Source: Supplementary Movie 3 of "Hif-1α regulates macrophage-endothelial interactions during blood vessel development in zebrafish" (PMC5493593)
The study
The authors use zebrafish embryos, including mutants lacking both hif-1α genes (hif-1aa and hif-1ab) and embryos with macrophages ablated, to study how macrophages and the endothelial cells that line blood vessels behave during vessel development and after low-oxygen stress.

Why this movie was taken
It shows a wild-type embryo, without the mutations, as part of the description of the dorsal longitudinal anastomotic vessel (DLAV) in the trunk. Endothelial cells are green (kdrl:EGFP) and macrophages are red (mpeg:mCherry); yellow means the two signals overlap in the projection. It is a single panel, dorsal view, of maximal intensity projections of confocal stacks. The time-lapse starts at 30 hours post fertilization. The methods give one image every 30 min for up to about 16 h, but the exact interval and end time of this file are not stated and are unsure. No clock or scale bar is visible in the first and last frames.

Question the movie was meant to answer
How do the DLAV endothelial cells behave over time in a wild-type embryo, and where are the macrophages relative to them?

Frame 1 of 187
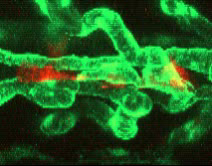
The dorsal longitudinal anastomotic vessel (DLAV) is the roof of the zebrafish trunk circulation, a pair of tubes running along the body on either side of the midline. In other work, endothelial cells sprout up between the somites as intersegmental vessels, and from about 30-32 hpf their tip cells fuse with neighbours on the same side to build the DLAV. It is paired at first, is lumenized by about 48 hpf, and the two sides connect into a plexus later (PMC8977097). Macrophages patrol this tissue and, in other vascular beds, can bridge sprouts, engulf debris or signal to endothelium. The movie asks how these endothelial cells behave when hif-1α is intact, and where macrophages sit meanwhile.

Here the kdrl:EGFP endothelium forms two roughly parallel tubes linked by a broad cross-connection. That is advanced for 30 hpf, so this view may not be a true starting point. Bright walls around dimmer interiors suggest that many segments are lumenized, though flow cannot be seen. The curved branch and ring-like profiles beside the tubes are probably intersegmental vessels bending away or viewed nearly end-on. An elongated mpeg:mCherry macrophage lies between the tubes, and another signal abuts the cross-connection. Their overlap with endothelium fits close apposition, but a projection cannot distinguish contact from stacking at different depths.

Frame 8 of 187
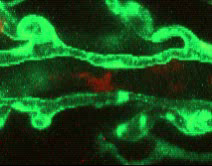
In this view the DLAV is two separate tubes with a wide, endothelium-free space between them, roughly one and a half to three tube widths across, and no cross-connection joins the two sides. Sudden pruning of the earlier bridge is unlikely, because the branches, tube spacing and macrophages all change in a single step. A hooked branch on one side and ring-like branches on the other appear in both views, so this is probably the same stretch of trunk at an earlier, simpler stage, with the bridged image placed ahead of it. The paired tubes seen here are the safer baseline for remodelling.

Both tubes have paired kdrl:EGFP walls around a dimmer core along much of their length, consistent with lumens. The hooked and ring-like branches join their outer sides, fitting intersegmental vessels that turn deeper. Compact bright patches in the walls are probably endothelial cell bodies, where cytoplasm and nucleus are thickest.

An irregular mpeg:mCherry macrophage with a thin extension sits in the midline gap, mostly clear of both tubes. Fainter signal lies near one inner wall, so proximity varies, and contact remains unproven.

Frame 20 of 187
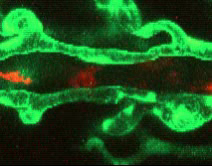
An endothelial cell in one DLAV tube is rearranging within an otherwise intact vessel. Its compact kdrl:EGFP body has stretched along the tube into a strip with two thick ends joined by a thinner stretch, and its bulk has advanced well past the shared drift of the neighbouring branches. That fits a cell elongating and migrating within the wall, as endothelial cells do in other vessels during remodelling. The two ends could instead be daughters after division, but no nuclei are marked. A bright spot in the adjacent side branch also edges toward the tube; the opposite tube keeps its form.

The midline macrophage stays roughly in place but draws in its extension and becomes more compact, briefly overlapping the nearby wall. Another faint mCherry signal appears beside the rearranging endothelial cell, then fades, so any encounter was brief. A brighter, elongated macrophage has now entered the midline gap, against the drift, so it probably migrated in. Nothing here shows that macrophages drive the endothelial change.

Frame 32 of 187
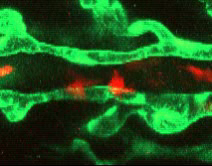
Macrophages have moved from the midline gap onto one DLAV tube, the one whose endothelial cell was rearranging. The resident midline macrophage shifts sideways until its mpeg:mCherry signal overlaps the tube wall. A second, much brighter macrophage then appears within one acquisition step beside the rear of the stretched endothelial cell. It has a tapered body pointing toward the midline and a thin foot lying along the wall, a shape typical of a crawling cell. Its approach falls between acquisitions, so it may have crawled along the gap or risen from another depth. The overlap suggests close apposition but does not prove contact.

The endothelial cell had already elongated before this arrival, which argues against this macrophage having started it. Its rear thickening now thins while the front stays compact and gains little beyond the drift, so it may be drawing up its tail; that also weakens the two-daughters reading. Both tubes stay continuous. The macrophage seen earlier entering the gap has shortened and mostly left with the drift, while another comes into view at the opposite end.

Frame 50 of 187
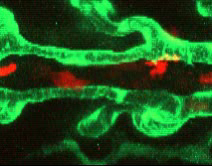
The brightest macrophage is probably patrolling the midline gap, visiting one DLAV tube and then the other. It first spans the gap, with branched mpeg:mCherry protrusions over the far wall and its other end at the tube it started on. It then lies along that original tube, and finally overlaps the far tube beside the base of the hooked branch. With such large steps between acquisitions, these could be different cells, but one crawling cell is simpler. The dimmer macrophage stays nearby and pulls mostly clear of the wall. Any contacts are therefore short-lived.

The rearranging endothelial cell does not follow the macrophage. Its compact body narrows into a wedge across the tube and slips slightly backward relative to neighbouring branches, so its advance has stalled.

The endothelium of the hooked branch and adjoining tube is changing too: dim cores replace formerly solid kdrl:EGFP, and the branch's outer link thickens. Lumen widening with thinning of the endothelium would explain this, though a focal shift could contribute. No new bridge forms between the tubes.

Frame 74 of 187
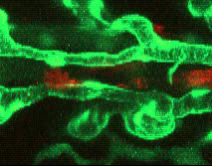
The endothelium of the DLAV is sprouting across the midline: one tube has extended a slender kdrl:EGFP process into the gap, the first step here toward a possible new cross-branch. A short nub on the inner wall beside the hooked branch grows into a thin thread, then thickens and curves until it spans most of the gap without visibly joining the far tube. Actin-driven protrusion of a tip-like cell probably underlies this. The gap itself is now about a third narrower than when the tubes were first seen apart, which shortens the crossing, though a slight roll of the embryo could add to this in projection.

A bright macrophage lay beside the nub and overlapped that tube just before the thread lengthened, and faint mCherry briefly marks its base. It then leaves, but a second, broader macrophage closes in on the sprout from along the gap. The sprout is therefore rarely far from a macrophage, and proximity does not establish cause.

The bright macrophage next appears on the rearranging endothelial cell, then vanishes. That cell rounds against the inner wall, then spreads and crawls back about two-thirds of the way it had advanced, so its stall was the start of a reversal. The hooked branch's dim core now runs more clearly into the tube, supporting lumen opening, although its outer link has narrowed to a strand.

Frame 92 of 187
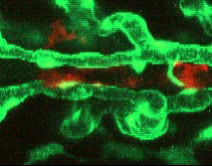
The endothelial sprout is searching the midline gap, advancing, withdrawing and regrowing rather than extending steadily. Its kdrl:EGFP thread first lengthens almost to the opposite tube, collapses to a short stub by the next acquisition, then returns thicker and bent in a new direction. Actin turnover with unstable adhesion probably underlies this, though a tip leaving the imaged depth could mimic withdrawal. The gap keeps narrowing, to little more than half its first width.

The nearby macrophage stays through this cycle and reshapes from a broad body into a branched cell spanning the gap. Its mpeg:mCherry arms now overlap the sprout's base and lie at its tip, close to a bright endothelial patch on the opposite tube. It could be guiding or bridging the two vessels, but the sprout retracted with the macrophage close by, and fusion is not visible.

Near the hooked branch's base, endothelium bulges into a second, pointed nub. Only dim mCherry lies near it, reaching the nub as it first bulges, so a bright macrophage is not needed there but a faint or deeper one may take part. In the far tube, the cell that had reversed crawls all the way back to about where it started, beneath the resident midline macrophage, as a ring opens in the wall beside it, possibly local lumen remodelling.

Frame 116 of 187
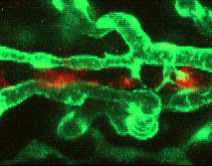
The endothelium is now building two candidate cross-branches. The first sprout stops collapsing: its kdrl:EGFP base broadens into a stalk with a dimmer core, perhaps as more cytoplasm or a second cell moves in and a lumen begins. Its tip stretches along the macrophage toward the far tube, then gives way to a fork, with one arm redirected to another stretch of that tube. This looks like a tip cell testing several targets.

The second nub lengthens late, and fine filopodium-like threads nearly reach the far tube; fusion is not resolved. A small mCherry signal lies beside its tip, so this sprout too has macrophage signal close by.

The macrophage stays at the first sprout and rounds up as the fork forms. A bright EGFP patch then overlaps it: an endothelial branch stacked over it, or possibly engulfed fragments. Beneath, the far tube looks interrupted between the rounded junction of its large side branch and a newly rounded segment, suggesting local narrowing or cell rearrangement, though a depth shift could contribute. In the sprouting tube, mCherry fills one stretch between its walls for a single acquisition, possibly a cell in the lumen or one crossing at another depth.

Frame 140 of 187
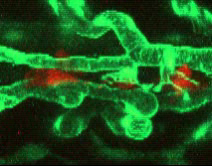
The endothelium is turning both exploratory sprouts into probable cross-branches. The second sprout changes most: its kdrl:EGFP thread reaches the far tube, its stalk fills in as cytoplasm or a cell body probably moves in, and then it sends a broad process sideways along the midline. Bright endothelial patches appear where it meets the far wall, suggesting contact, but junctions and a shared lumen are not shown.

The first sprout keeps its fork. One arm gains a thick foot near the far tube, while the other becomes fine, branched strands over the macrophage. The bright overlapping patch resolves into these strands, which weakens the engulfed-fragment reading and favours endothelial processes laid across or around that cell.

The macrophage stays at the fork, and mpeg:mCherry signal flattens beneath the second sprout, so both are closely accompanied. Support or guidance is possible but untested. Elsewhere, the sprouting tube's narrow segment widens around a dim core as its bright cell body spreads away, consistent with lumen opening.

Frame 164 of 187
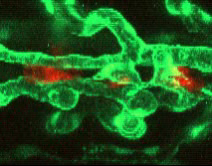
The endothelium is turning its sprouts from solid strands into vessel-like connections. The second sprout's compact kdrl:EGFP body hollows progressively: a dim pocket opens beside it, and the cytoplasm is pushed into a crescent around a growing core. Its sideways process thins into fine threads and then thickens into a pointed wedge, with little net change in reach, while the body behind it creeps along the midline, so exploration and lumen formation run together. The first sprout broadens into a wide, walled stalk with a dimmer interior. Its fine strands merge into thicker endothelium toward the far tube, while the endothelium-free space between the sprouts shrinks by roughly half. Fluid pressure from the parent lumen or vacuole fusion could open such cores, but neither flow nor a continuous channel is shown.

The macrophage at the first sprout stays, though more of its mpeg:mCherry signal now lies beyond the widened stalk. The flattened one shortens and overlaps the second sprout's opened wall. Both therefore remain close beyond first contact, compatible with support but not proof of it.

In the far tube, bright patches redistribute and ring profiles sharpen, suggesting continuing wall rearrangement, with depth shifts possible.

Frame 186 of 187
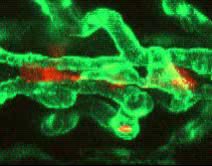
The endothelium is consolidating the midline connections while still exploring. The second sprout's broad kdrl:EGFP process advances further along the midline until it reaches the neighbouring resident macrophage, which then extends a tapered mpeg:mCherry arm onto it. The endothelium thus advances first and the macrophage reaches out second, though either could be probing the other. The sprout's crescent flattens into a longer walled profile, while the space between the two sprouts shrinks to a small remnant, suggesting local merging. A thin dark seam now separates much of the second sprout from the far tube, so that connection is less secure than I suggested.

The first sprout remains a broad bridge, with the macrophage's signal increasingly overlapping its edge near the far tube. Continued apposition fits support, but does not test it.

Two brief signals appear within the ring-like profiles on the far side. A round, bright EGFP body shows for a single acquisition and is gone by the next, and a compact mCherry streak appears in the adjoining ring at the last one. Each could be a blood-lineage cell in the lumen or a cell stacked over it. Lumens look open, but flow across the bridges remains unproven.

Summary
The DLAV's endothelial cells move within intact tubes, sprout across the midline and form candidate cross-branches, with macrophages patrolling between them. No clock is shown. The file holds 31 distinct images, about six frames each, so at 30 min per image frame 8 would be 30 hpf and the end about 45 hpf. The image in frames 1-7 nearly matches frame 186 and continues its trends, so it is probably the final image placed first; the paired tubes at frame 8 are the real baseline.

From frame 8 the two tubes are separate, and the gap between them narrows to little more than half its width by frame 92, through tube widening and convergence, perhaps with some roll of the embryo. An endothelial cell advances along one wall by frame 32, reverses, and is back near its start by frame 92. A nub on the opposite tube is visible by frame 50 and extends a thin thread by frame 56 (about 34 hpf if the interval is 30 min). It collapses and regrows by frame 92, then forks by frame 116 as a second sprout lengthens. By frame 140 both nearly span or reach across. They then broaden and hollow by frames 164–186, with macrophages still beside them. Fusion and flow are not shown.

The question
The movie answers this partly. Wild-type endothelial cells stay dynamic: they migrate back and forth within the wall (frames 20–92), send protrusions into the midline (56–74), retract and regrow them (92), and build a broad bridge (140–186).

Macrophages mostly occupy the midline gap. One resident stays at nearly the same place along it throughout, and a brighter one makes brief visits to either tube (32–62). Another moves in on the first sprout from about frame 68 and stays at its tip and fork to the end; dimmer signal lies beside the second sprout from its start. Neither sprout is clearly macrophage-free. Projection leaves contact and depth unresolved. In the companion dorsal movie of a hif-1α mutant, the two tubes stay apart and make only short-lived nubs, with no clear macrophage signal in view. That agrees with a need for hif-1α but compares single embryos, so neither movie separates macrophage from endothelial causes.

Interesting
Both sprouts arise from one tube, near the base of the hooked branch. Local flow or junction tension there might favour sprouting. The location is clear, but the cause is a guess from one embryo. Mapping sprout sites in many embryos, with flow imaging and brief heart-rate reduction, would test it.

Opposite the first bridge, the far tube looks interrupted from about frame 116 and dims gradually to the end. Blood might be rerouting through the new connection while that segment narrows or is pruned. I am unsure, because depth changes could mimic this. Single z-planes with a junction marker and dye angiography would decide.

Brief signals appear inside tube profiles for one acquisition each: mCherry filling part of the sprouting tube (frames 104–109), a round EGFP body in a far-side ring (170–175), and an mCherry streak in the adjoining ring (182–187), absent from the probable final image. They could be circulating cells, which would imply open lumens. My confidence is low to moderate, since a cell stacked at another depth is possible. Fast single-plane imaging with a blood-cell marker would test this.

